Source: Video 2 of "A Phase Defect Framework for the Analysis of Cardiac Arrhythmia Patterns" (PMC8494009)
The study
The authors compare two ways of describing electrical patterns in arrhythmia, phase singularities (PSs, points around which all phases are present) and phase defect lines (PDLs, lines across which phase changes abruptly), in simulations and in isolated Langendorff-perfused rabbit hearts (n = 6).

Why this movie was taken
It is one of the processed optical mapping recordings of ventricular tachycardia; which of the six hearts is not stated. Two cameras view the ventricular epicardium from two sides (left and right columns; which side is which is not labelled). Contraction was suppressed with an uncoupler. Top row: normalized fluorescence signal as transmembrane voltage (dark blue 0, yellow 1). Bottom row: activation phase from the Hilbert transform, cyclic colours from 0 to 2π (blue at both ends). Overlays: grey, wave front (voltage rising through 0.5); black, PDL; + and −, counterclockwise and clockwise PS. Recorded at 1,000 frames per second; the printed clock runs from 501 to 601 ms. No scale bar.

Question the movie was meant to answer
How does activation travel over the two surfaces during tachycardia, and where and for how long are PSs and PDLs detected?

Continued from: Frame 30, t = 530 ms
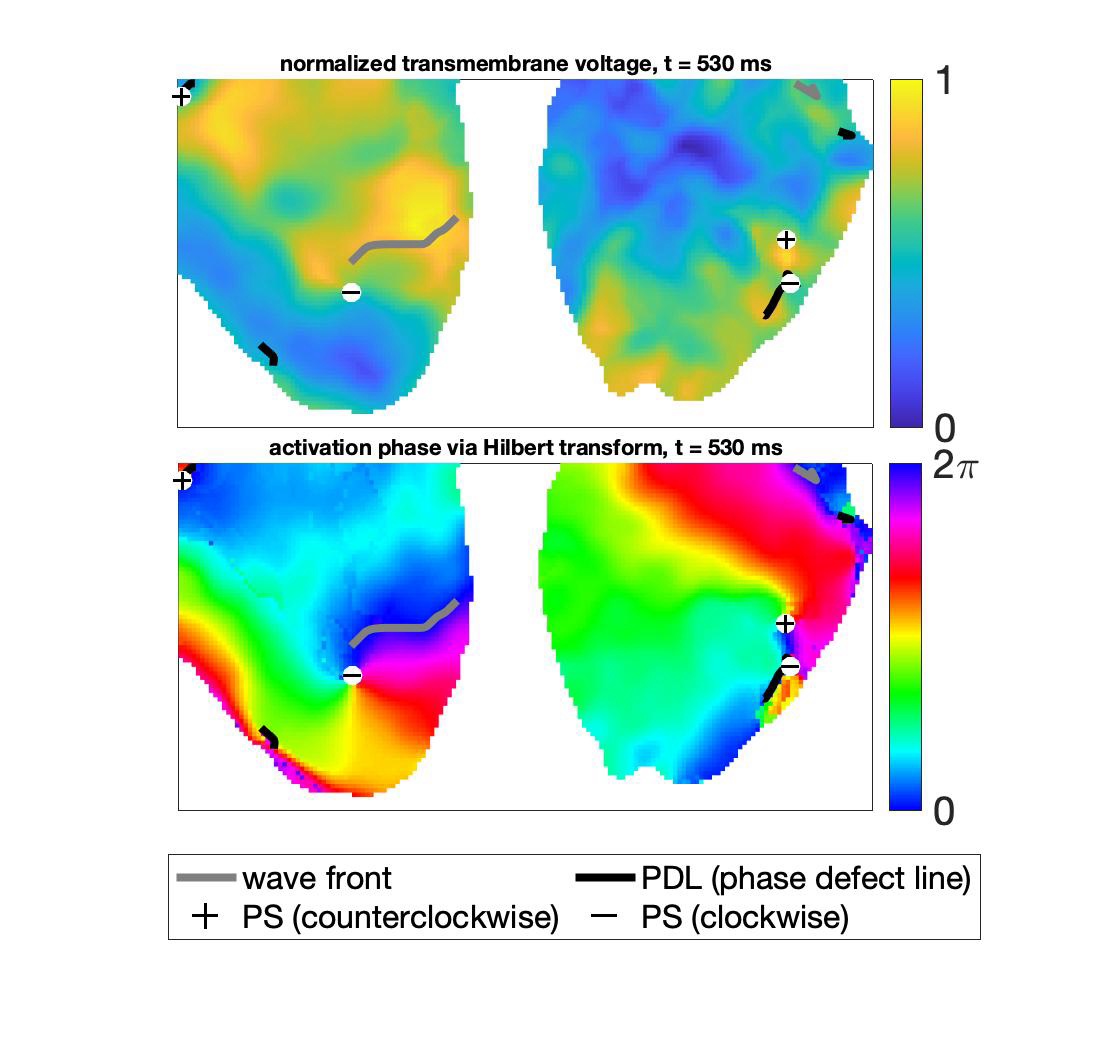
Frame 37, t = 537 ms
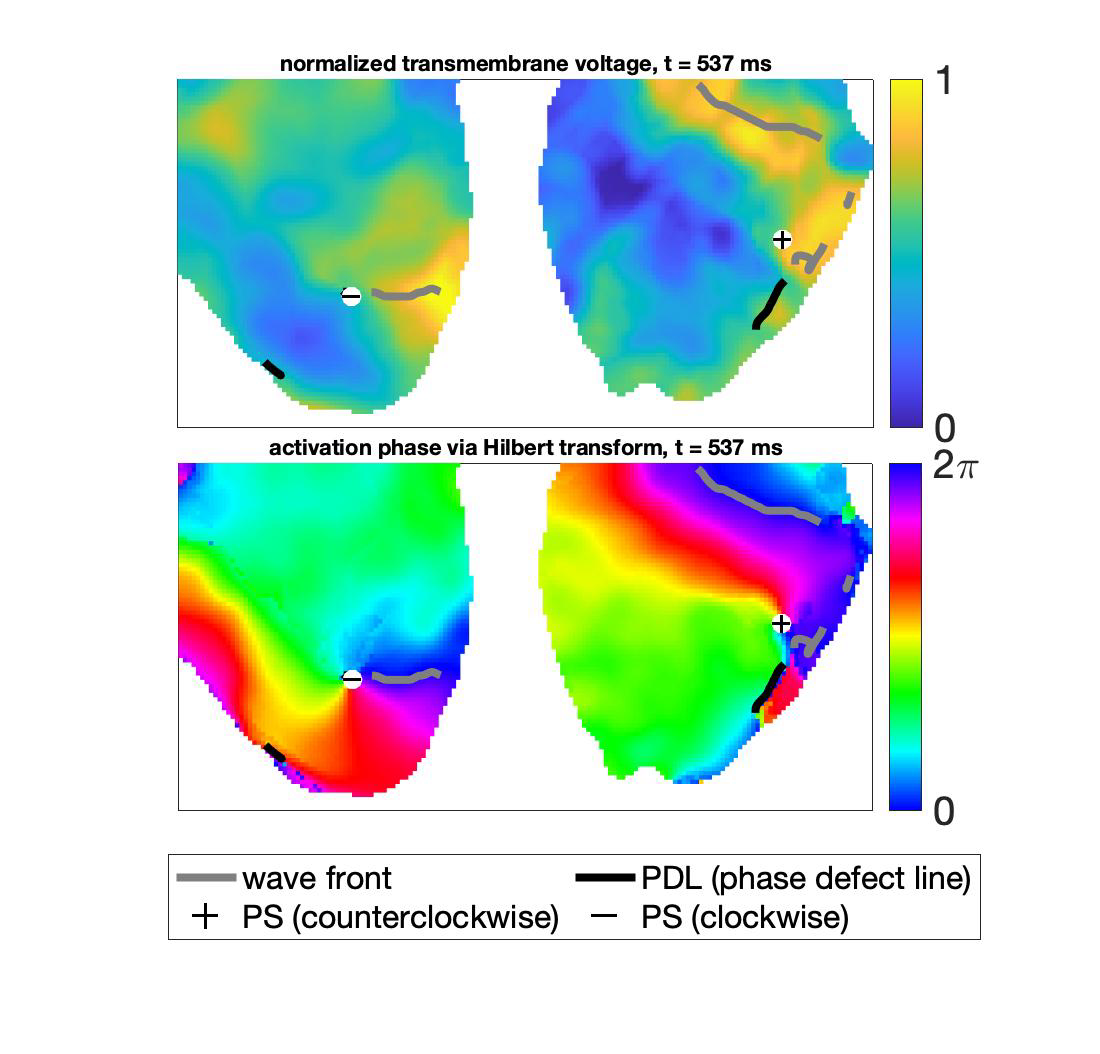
The ventricles are starting their next activation on one side while the clockwise wave keeps turning on the other. In the view with the clockwise pivot, the arm travels farther down the flank, its outer end faster than its inner end, while the PS barely moves. Basal cells repolarize, and apical cells ahead, still at low voltage, move later in phase. Only a speck of PDL flickers at this pivot at 535–537 ms, and the circuit still has to close through the apex.

In the other view, the basal fragment has grown into a long oblique front resembling the one at 501 ms, so activation is recurring along a similar route. The flank strip has also depolarized, gaining front fragments by 537 ms. Just inside it, repolarizing cells lie across the PDL and have not joined in, which fits block by refractoriness. From 532 to 536 ms the PDL reached up to the counterclockwise PS, but only its apical part remains. Clockwise PSs multiplied and vanished along it, so here the line persists better than its points, though near the less certain edge.

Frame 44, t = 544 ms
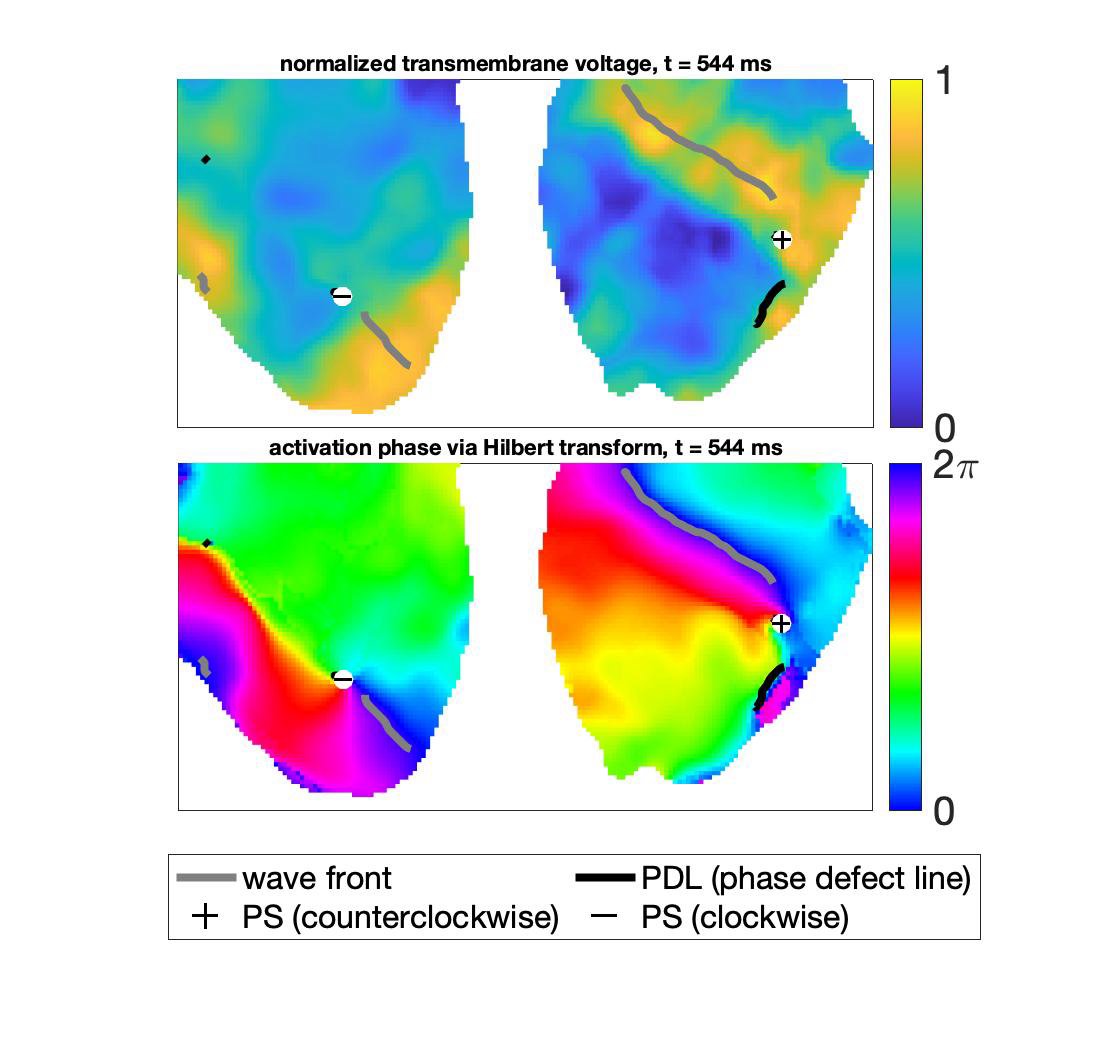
The clockwise circuit is close to completing a turn. The arm has swung from the flank toward the apex, and apical cells that had recovered are depolarizing ahead of it. The opposite flank is depolarizing too, with a front fragment at its edge by 544 ms. Both resemble 501–505 ms, suggesting a cycle of roughly 40 ms, although that edge fragment could arrive from muscle out of view. Between this flank and the still-recovering basal cells, the phase step is narrowing again, while short PDLs flicker at the PS and at the step's basal end. The block that lifted earlier is probably re-forming each cycle, as a late wave meets refractory cells.

In the other view, the basal and flank fronts merged at about 539 ms, the flank part died out by 541 ms, and one oblique front advances counterclockwise around a fixed PS. The flank-edge PDL lasts throughout, while extra PSs on it come and go, so the line remains the steadier marker.

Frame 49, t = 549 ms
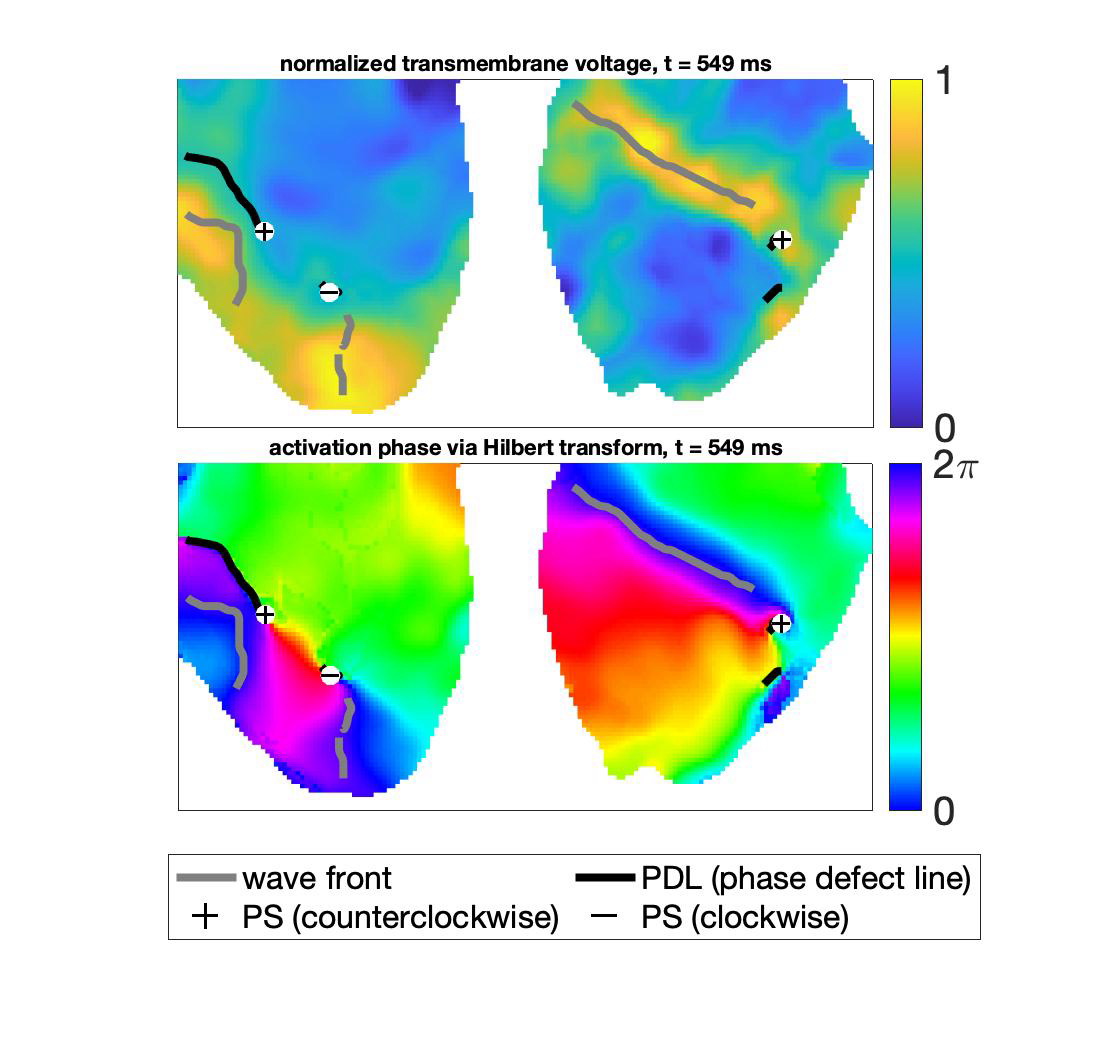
In the view with the clockwise pivot, conduction block is re-forming, as the last note proposed. The flank wave has grown from an edge fragment into an arc heading inward, but basal cells across the phase step are still repolarizing and probably refractory. Between them, PDL fragments joined into one line by 546 ms, before any PS lay on it. A counterclockwise PS then appeared and shifted to the line's inner end, with a clockwise partner at the tissue edge only at 548 ms. Such a pair probably marks the ends of block rather than new rotors. Meanwhile the apical arm swings clockwise about its nearly fixed PS toward the flank wave. They have not met, so the collision seen at 508 ms may recur slightly late.

In the other view, the oblique front advances apexward while basal cells behind it repolarize. The counterclockwise PS stays put, but the flank-edge PDL shrinks as edge cells move into their next cycle, so here the point outlasts most of the line.

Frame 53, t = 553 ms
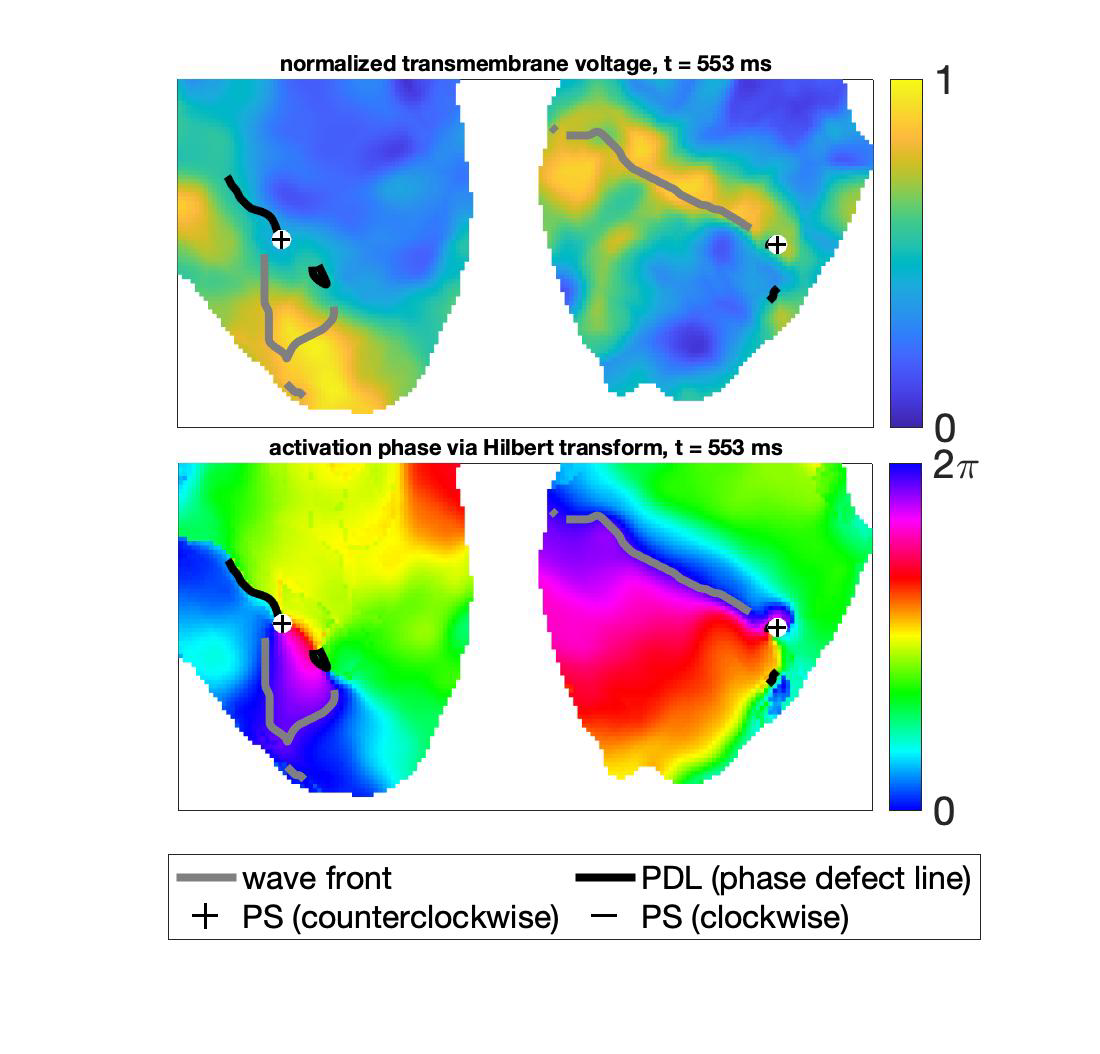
The clockwise circuit has now repeated its collision: the flank and apical waves join at 553 ms near the apical flank, about 45 ms after they met at 508 ms. As before, one cup opens basalward, leaving a small remnant beyond the junction. This makes a stable re-entrant route more convincing and puts this cycle nearer 45 ms than the earlier 40 ms estimate. The flank wave's basal limb, facing the PDL, died out by 552 ms without a front appearing beyond, as expected if it met refractory cells. The PDL is receding from the tissue edge, while its counterclockwise PS and the clockwise pivot move closer together, narrowing the unexcited channel between them. At 553 ms the pivot's PS is no longer drawn, yet a compact PDL marks the same site, so the pivot probably persists.

In the other view, the flank end of the front sweeps apexward around a nearly fixed counterclockwise PS. A flank strip again depolarizes ahead of it, as at 514 ms, so that early activation also recurs. The edge PDL has almost gone.

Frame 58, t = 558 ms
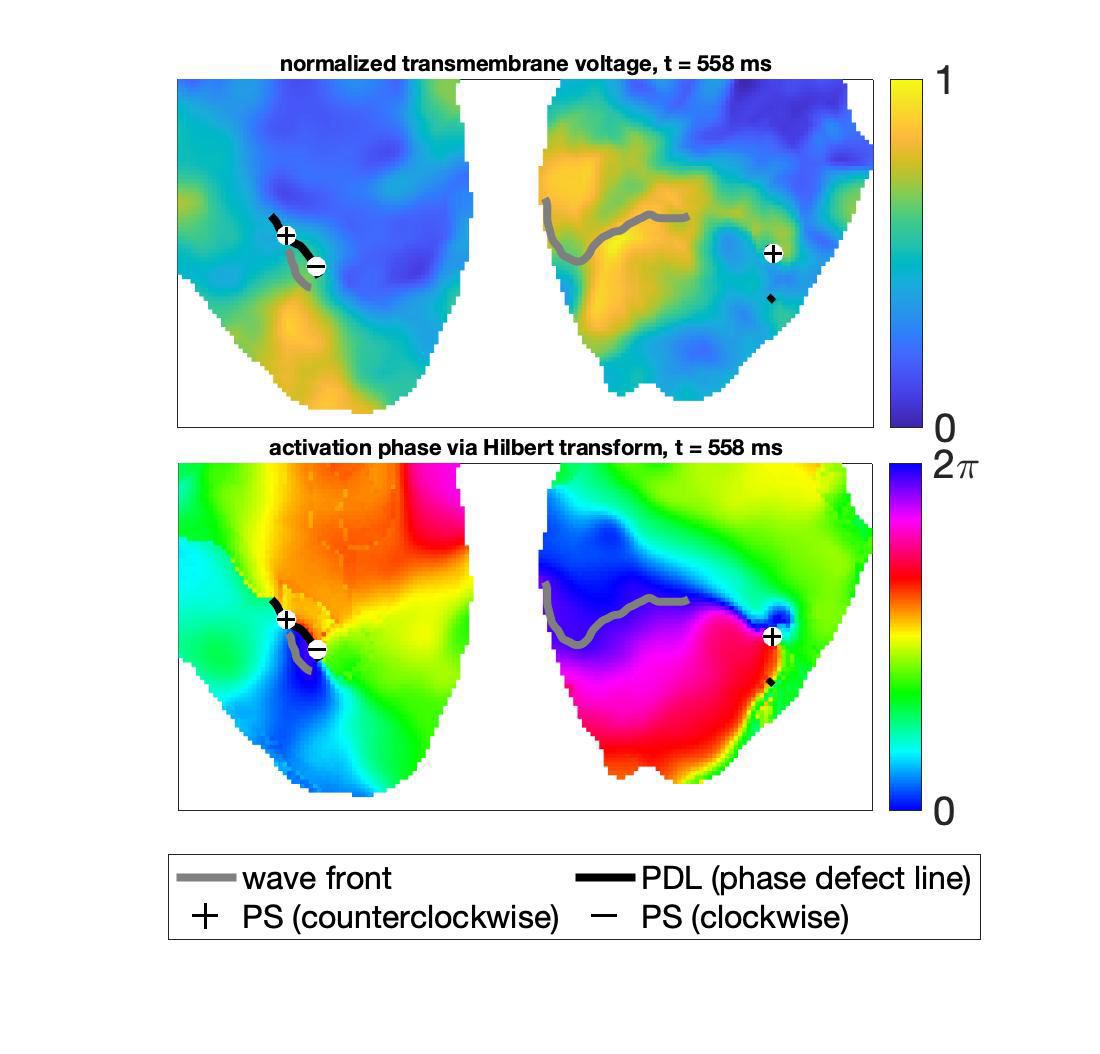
In the view with the clockwise pivot, the merged wave is being penned in rather than released toward the base. The clockwise PS was redrawn at 554 ms, so that pivot did persist, and one PDL now joins it to the counterclockwise PS. Against this line the cup has shrunk to a short front, as the last unexcited pocket depolarizes and flank and apical cells repolarize. Basal cells across the line stay at low voltage, with phase only mid-cycle, so they were probably still refractory. About 45 ms earlier a basal patch was already firing here; none has appeared now, so the cycles differ. If block holds, this pair could cancel and the surface circuit fail, unless excitation slips through or arrives from elsewhere.

In the other view, the flank strip depolarizes strongly and joins the main wave. The front bulges apexward there while its inner end stops short of the nearly fixed PS, where depolarization is weaker.

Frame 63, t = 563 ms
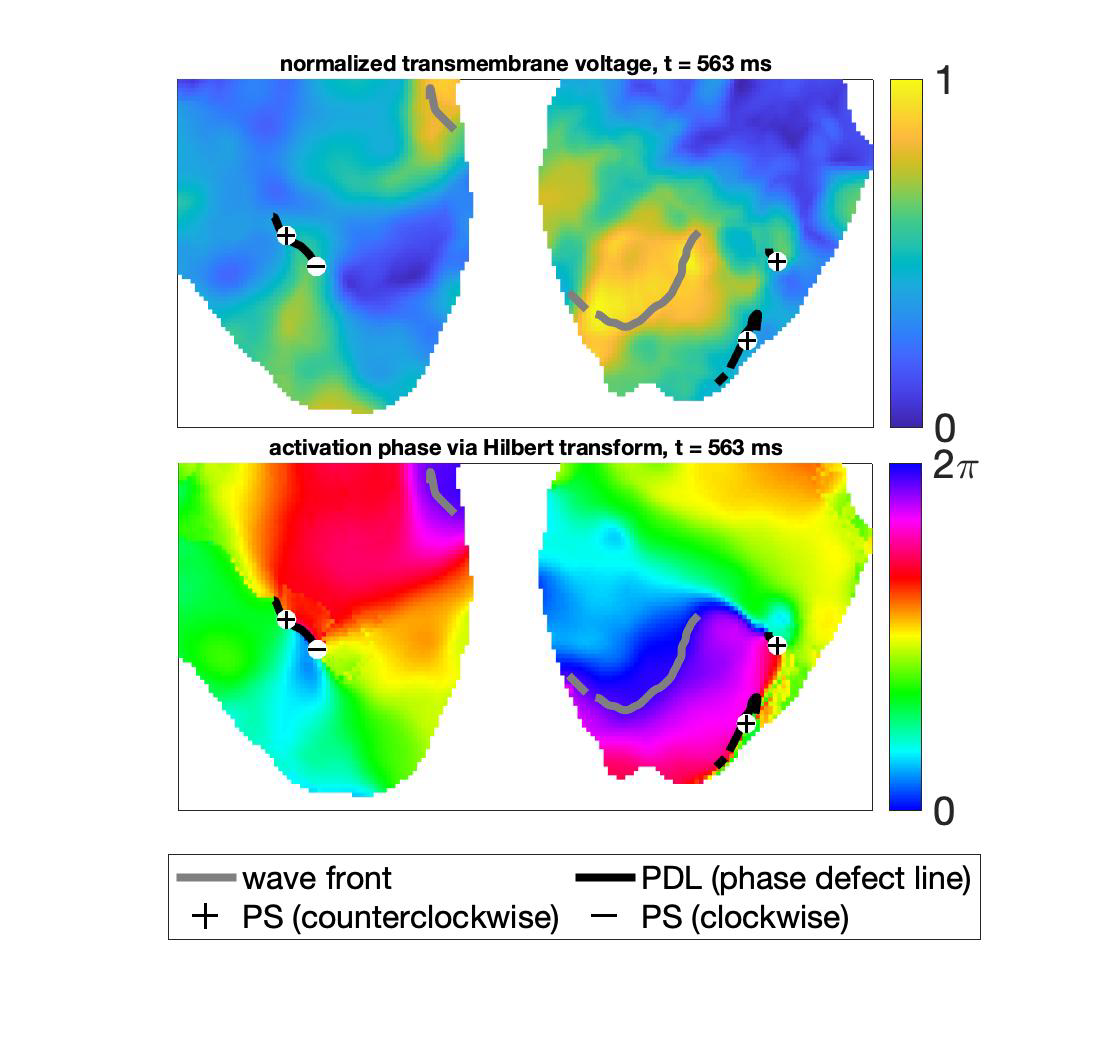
The penned-in wave has now died out in the view with the clockwise pivot. Its last front vanished by 561 ms against the PDL, with none appearing directly beyond it, as expected if those basal cells were refractory. The opposite-handed PSs have not cancelled: they mark the same line without a front, because phase still differs sharply across it.

Yet the far basal flank is firing again. It depolarized steadily and gained a front at 562–563 ms, about 45 ms after fragments appeared there at 518 ms, with weaker depolarization curving inward. Since no front crossed the block, excitation probably arrived through muscle out of view or from deeper layers. This weakens the earlier idea of a purely surface route over the base.

In the other view, the front's flank end sweeps apexward as basal flank cells repolarize, while its inner end and the counterclockwise PS move little. From 560 ms, a PDL grows just apical to that PS, along the same tissue edge, between late-phase cells inside it and mid-cycle cells at the edge, gaining an edge PS only at 563 ms.

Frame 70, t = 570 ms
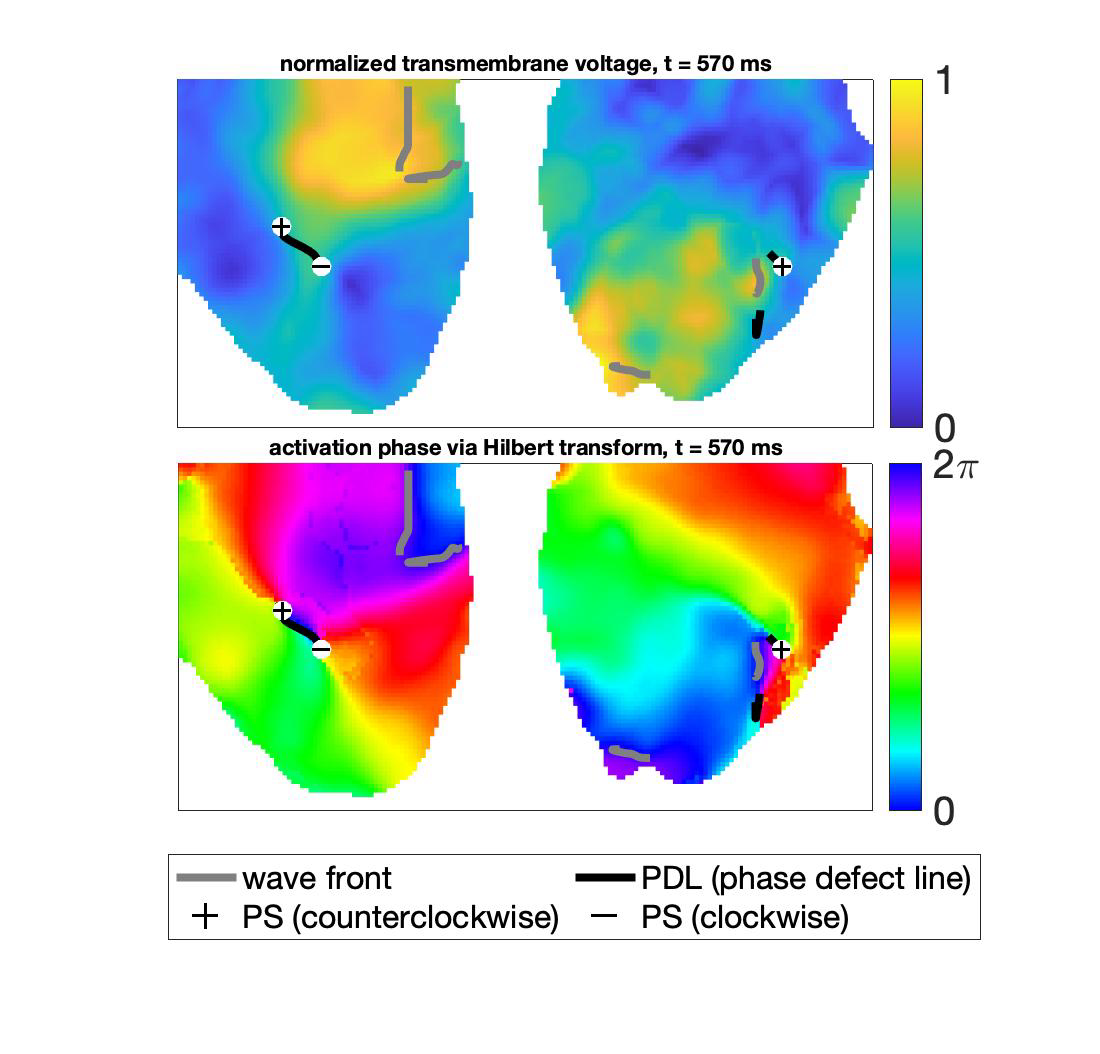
The basal muscle that the blocked wave never visibly crossed into is now being excited, in the view with the clockwise pivot, and in the reverse order from last cycle. The far flank edge rose first, at about 557 ms, and the middle of the base passed mid-voltage at about 562–565 ms; last time the middle led, at about 504 ms, and the flank followed at 512 ms. The flank has kept to about 45 ms, but mid-basal cells waited about 60 ms. They rise within about 3 ms of one another, probably through rapid conduction or input from deeper layers rather than a slow surface wave. The drawn front, near the voltage crest, trails them. Both PSs and their PDL stay in place, but roles across the line have switched: basal cells are activating while apical cells recover. The next test is whether this excitation can enter there.

In the other view, the front swept apexward and toward the edge PDL, split at 568 ms, and nearly died out by 570 ms, about 43 ms after its predecessor. Edge cells advance only from mid-cycle toward late phase as the inner cells activate, consistent with block. The edge PS vanished, reappeared with opposite handedness and vanished again while the PDL remained, though shortening; the counterclockwise pivot barely moved.

